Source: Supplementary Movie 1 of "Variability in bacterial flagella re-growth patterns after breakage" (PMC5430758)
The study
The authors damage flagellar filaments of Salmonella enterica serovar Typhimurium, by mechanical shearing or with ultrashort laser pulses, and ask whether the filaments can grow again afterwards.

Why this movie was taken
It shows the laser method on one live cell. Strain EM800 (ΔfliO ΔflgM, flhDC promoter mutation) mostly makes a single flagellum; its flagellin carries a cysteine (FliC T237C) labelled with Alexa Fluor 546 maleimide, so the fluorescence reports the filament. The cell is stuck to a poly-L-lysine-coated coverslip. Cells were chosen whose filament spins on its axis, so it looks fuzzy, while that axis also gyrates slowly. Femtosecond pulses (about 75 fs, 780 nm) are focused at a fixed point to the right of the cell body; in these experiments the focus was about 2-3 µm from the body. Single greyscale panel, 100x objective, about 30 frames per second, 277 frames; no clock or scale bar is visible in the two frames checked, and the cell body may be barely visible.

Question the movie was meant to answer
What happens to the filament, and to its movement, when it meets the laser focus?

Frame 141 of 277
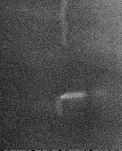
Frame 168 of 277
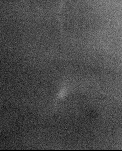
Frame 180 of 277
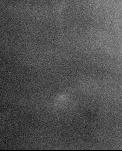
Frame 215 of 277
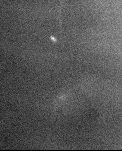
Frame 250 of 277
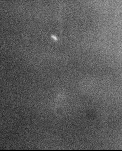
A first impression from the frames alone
Gyration becomes about three to four times faster after tip loss, close to what a cubic drag law predicts. Measured in the notes: a similar orientation recurs after about 1.7 s before the cut, 0.6 s just after it and about 0.45 s later. Established: rotational drag of a slender rod swinging about one end rises roughly with the cube of its length. Inference: at equal driving torque, speed-ups of 2.8 and 3.8 imply remaining lengths of about 0.71 and 0.64. The bleached band lies at roughly 0.6-0.85 of the length, so the agreement is good. The cell would be an internal before-and-after test of what load sets gyration, and gyration period could report filament length without labelling the end.

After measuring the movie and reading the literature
Cut flagellum swings faster, as paper says
In the one cell filmed, after a laser cuts off the tip of its rotating flagellum, the stump swings round about 2.6 times faster at first and about four times faster within four seconds; the authors already report the speed-up and its cause, and one movie cannot prove the cube-of-length rule.

The cubic-drag claim could not be tested here: it needs several cells, a visible stump end and measured spin, and there is one cell, one cut and one movie.

A Salmonella cell stuck to glass carries one spinning flagellum whose axis also swings slowly in a cone. The first reader claimed that after a laser removed the tip, this swinging became three to four times faster, as expected if drag rises with the cube of length.

The speed-up is seen. Before the cut, one turn takes about 56 frames. Afterwards turns take about 21, 15.5, 17, 14, 14.5, 12 and 13 frames: 7 of 7 are shorter than both earlier turns. A brightness count agrees, as do 11 of 12 other analysis settings, and none of five empty places gives a comparable signal after the cut. Refocusing at frames 149-151 spoils later length measurement but cannot shorten a recurrence time.

Tip loss as the main cause is inferred, at about 85%. The previous pass bleached a band while the tip stayed attached, and the whole turn shortened only by 7-20%. That control is imperfect: over part of its sweep the filament already moved about 1.6 times faster than on the first pass, and over another part more slowly.

The cubic law is compatible but weakly constrained. The cut lies in a dark band between 0.60 and 0.84 of the length. At constant torque my drag estimate gives anything from 4.6-fold to 1.7-fold over that band. Data of 2.6-fold at first and about 4-fold later allow exponents from about 2 to nearly 5. The reader's agreement at 0.71 and 0.64 would have been reached by almost any moderate speed-up.

The turns also keep shortening (one-sided permutation p = 0.004, or 0.03 without the first turn; the rank test without it gives 0.12). Angular speeds of single late sweeps do not rise steadily. A fixed stump at constant torque should jump once. Further trimming, height above the glass, or motor output might explain the drift; this movie cannot choose.

The source paper makes the central point: the legend says gyration accelerates 'because the filament is now shorter', and the text uses acceleration to recognise a cut. Figure 3 gives images without rates. The physics is in PMC4686982: revolution rate equals motor torque over transverse resistance, and falls with radius in 42 E. coli cells.

What is left as new is a rough number for one cell and an unexplained gradual quickening.

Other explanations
1) Refocusing at frames 149-151: changes appearance, not recurrence time. About 0.03.
2) Frame-rate change or splice: the loose tip moves continuously through frames 147-156 and no frame difference stands out there. About 0.03.
3) Laser exposure or a weakened filament, rather than tip loss: FOR, the bleach pass was about 1.6 times faster than the first over 5-80 degrees and that turn was 7-20% shorter. AGAINST, whole-turn period stayed at 50-55 frames until tip release and then fell to 21 or less. As main cause, about 0.09.
4) Further laser trimming of the dark stump end (later quickening only): not excluded; the end is dark, then out of focus. About 0.35.
5) Changing wall distance, or motor torque/stator number (later quickening only): not excluded, as height and spin are not measurable. Published theory makes revolution independent of tilt. About 0.4.
6) Constant spin speed instead of constant torque: my estimate gives only 2.5-2.9 times at fractions 0.57-0.60 and 1.8-1.9 at 0.72. This fits the first turn (2.6) with a short stump, not the final about 4 times. Disfavoured, not excluded.

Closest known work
PMC5430758 (source, opened): same speed-up in the same cell, same stated cause, used as the cut criterion; gives no rate or scaling. PMC4686982 (opened; Torque-induced precession of bacterial flagella, 2015): stuck cells with spin plus slow revolution, rate = motor torque / transverse resistance, falling with revolution radius (a proxy for length) over 42 cells; uses gold beads on E. coli with chimeric motors and compares different cells, without a before/after cut. Left as new: only a rough number for one cell and the later gradual quickening. PMC6126814 (hook length) and PMC5514156 (load-dependent stator remodelling) were seen in searches and not opened; leads only.

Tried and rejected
Late stump length: bright part ends at about 20-22 px in frames 161-167, then is diffuse after refocusing. Locating the cut inside the bleached band: impossible, that stretch is dark. Single-sweep angular speed after the cut: only 3-7 points per sweep and inconsistent; whole-turn periods used instead. My first report treated the bleach pass as showing no comparable speed-up; a check shows it was faster over part of the sweep, so I lowered my confidence. Phase intervals extending beyond tip release were excluded from the clean pre-cut periods. Spin cannot be seen at 30 frames/s. Eight literature searches found no before/after cut test of gyration against length; this is not proof of absence.

